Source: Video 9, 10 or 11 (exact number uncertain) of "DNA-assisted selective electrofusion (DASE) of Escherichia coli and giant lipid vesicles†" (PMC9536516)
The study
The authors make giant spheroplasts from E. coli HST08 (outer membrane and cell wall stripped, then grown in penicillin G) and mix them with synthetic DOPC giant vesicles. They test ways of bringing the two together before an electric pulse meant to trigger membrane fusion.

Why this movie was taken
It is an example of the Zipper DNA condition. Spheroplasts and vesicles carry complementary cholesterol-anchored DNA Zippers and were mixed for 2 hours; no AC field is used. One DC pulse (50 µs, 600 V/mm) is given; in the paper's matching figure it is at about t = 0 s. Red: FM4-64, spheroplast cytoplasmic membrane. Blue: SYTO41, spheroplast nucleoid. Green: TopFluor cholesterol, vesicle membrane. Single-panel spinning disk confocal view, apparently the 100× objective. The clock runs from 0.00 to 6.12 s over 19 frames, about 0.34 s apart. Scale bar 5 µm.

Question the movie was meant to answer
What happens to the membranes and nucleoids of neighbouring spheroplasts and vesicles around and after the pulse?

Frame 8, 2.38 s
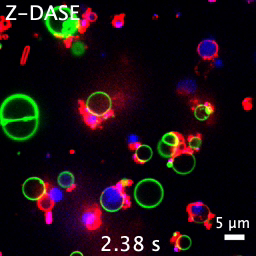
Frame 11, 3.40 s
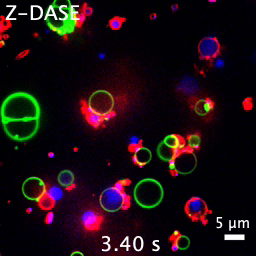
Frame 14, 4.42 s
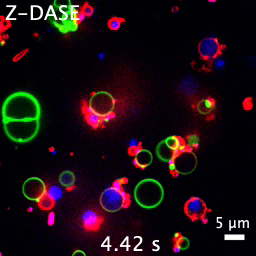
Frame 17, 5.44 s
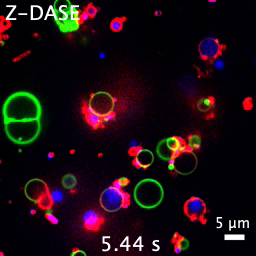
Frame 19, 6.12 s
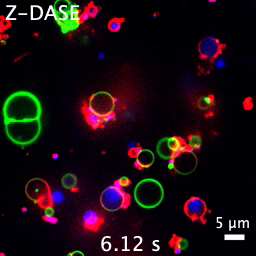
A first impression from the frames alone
An already lysed spheroplast merges with its vesicle about 3 s after the field-wide opening. Seen: the spheroplast expels its nucleoid by frame 7, yet it and the vesicle keep separate outlines to frame 15. From frame 16 FM4-64 runs up the vesicle side in a pear-shaped contour, and the TopFluor rim dims strongly by frame 19 while FM4-64 still divides the lobes. Known: electropores usually form within microseconds, and tight docking can hold a hemifused or defective contact. Inference: the pulse leaves a metastable contact, and DNA Zippers keep it close long enough to mature, so the fusion window may outlast the pulse by seconds. Because the cell is empty, this is membrane delivery without cargo. A focus change in the same seconds may exaggerate the TopFluor loss, but hardly the new contour.

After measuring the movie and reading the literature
An emptied cell merges with its vesicle late
In one pair, a stripped bacterial cell lost its DNA right after an electric pulse, but its membrane and that of the vesicle stuck to it appear to have joined only about three seconds later.

What could not be tested comes first: there is no z-stack, no content dye and no unpulsed or Zipper-free pair of the same kind, so tilt, full fusion, pulse causation and Zipper dependence stay open. The finding rests on one pair.

An E. coli giant spheroplast and a lipid vesicle sit stuck together at lower left. Between frames 6 and 7 the whole field changes and the spheroplast throws out its nucleoid: blue inside falls from 216 to 41. The two keep separate outlines to frame 15. Then the vesicle rim loses TopFluor and gains some FM4-64: the far-side red/green ratio goes from 0.35 at frame 14 to 1.30 at frame 19, starting 2.4-3.1 s after the pulse, while a free vesicle stays at 0.26-0.28. Green goes first beside the contact and last at the far pole, and the red walls form one pear-shaped contour. A pair the authors mark as fused shows the same signs at the pulse.

Several measurements go the other way. Most of the ratio change is green loss; red hardly rises at the pole. No green is seen entering the spheroplast, and the lost green is not recovered in plane. The pair shifts about 4 pixels. A red inner wall persists at frame 19. Dilution or quenching may explain the missing green (inference), but a tilting pair remains a real rival. Joining of the membranes, as hemifusion or fusion, is my reading at about 70%.

The first reader's metastable contact is not shown. The rim's slow green loss before onset also occurs in docked vesicles with no late step. Of four spheroplast-associated vesicles measured here, one has the late step. No other testable movie, of three, repeats an emptied spheroplast merging about 3 s late. A second Zipper movie has two of four measured vesicles starting one to three frames after the pulse, with the blue leaving during merging. A Zipper-free chain seems to merge one after another, the last at frames 14-16, by eye; this weakens, but does not refute, a need for Zippers.

The paper shows this field in Fig. 5, whose last panel matches about frame 12, before the event; its arrows mark other pairs. Captions put fusion in shown cases by 1.7 s. Waiting times and hemifusion before fusion are known for giant vesicles. What is left as new is one late, cargo-free example: a caution that early counts may miss late events.

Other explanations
These partly overlap.
1. Narrow connection made at the pulse that opens late: 25%, a route within the best explanation. For: slow green loss before onset. Against: R/G flat to f14; same slow loss in vesicles with no late step.
2. Merged or overlapping pair tilting or shifting in z: 18%. For: about 4 px shift, rod and small vesicle also move in f16-19, green not conserved. Against: red rises while green falls, contact-to-pole order. Needs a z-stack.
3. Spontaneous Zipper fusion unrelated to the pulse: 5%. The paper calls it rare, after hours. None noticed in f1-6, but that is only 1.7 s.
4. FM4-64 moving through water, or from debris, with quenching: 5%. Against: joined contour and a free vesicle gaining no red.
5. Bleaching or display artefact: under 2% (free vesicle flat).

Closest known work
Nearest opened: PMC9536516 (source): same system, early spheroplast-vesicle fusion and rare spontaneous fusion after hours. Left as new: one pair joining about 3 s after the pulse, after losing its nucleoid.
PMC11164401 (opened, passages): stochastic time to fusion of giant vesicles from field onset, up to 60 s. Same: waiting time. Differs: repeated pulses, no cells, no DNA.
PMC10257014 (opened, passages): direct fusion, hemifusion then fusion, and gentle merging of giant vesicles. Same: lipid mixing can precede the pore. Differs: nanoparticles, no pulse, no cells.
PMC8203622 (search abstract only): tight docking as a metastable state. Differs: vesicles, protein-mediated.
PMC4167692 (opened by keyword, no match): HeLa-vesicle electrofusion.

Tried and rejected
Bleaching or field-wide focus change: rejected by one flat free vesicle; local tilt is not rejected.
Slow green loss as a sign of a primed contact: dropped, since docked vesicles without a late step show it too.
Zipper-free comparison as a refutation of the Zipper role: softened. It is one AC-field chain, by eye, and vesicle-to-hybrid rather than spheroplast-to-vesicle.
Movie clock five times too fast: not supported.
Small new green vesicle as expelled rim membrane: cannot tell.
A check failed on an import, gave no data; a check replaced it with corrected start positions.
Open-access searches did not bring up the classic electrofusion timing papers, so absence in print is not claimed.

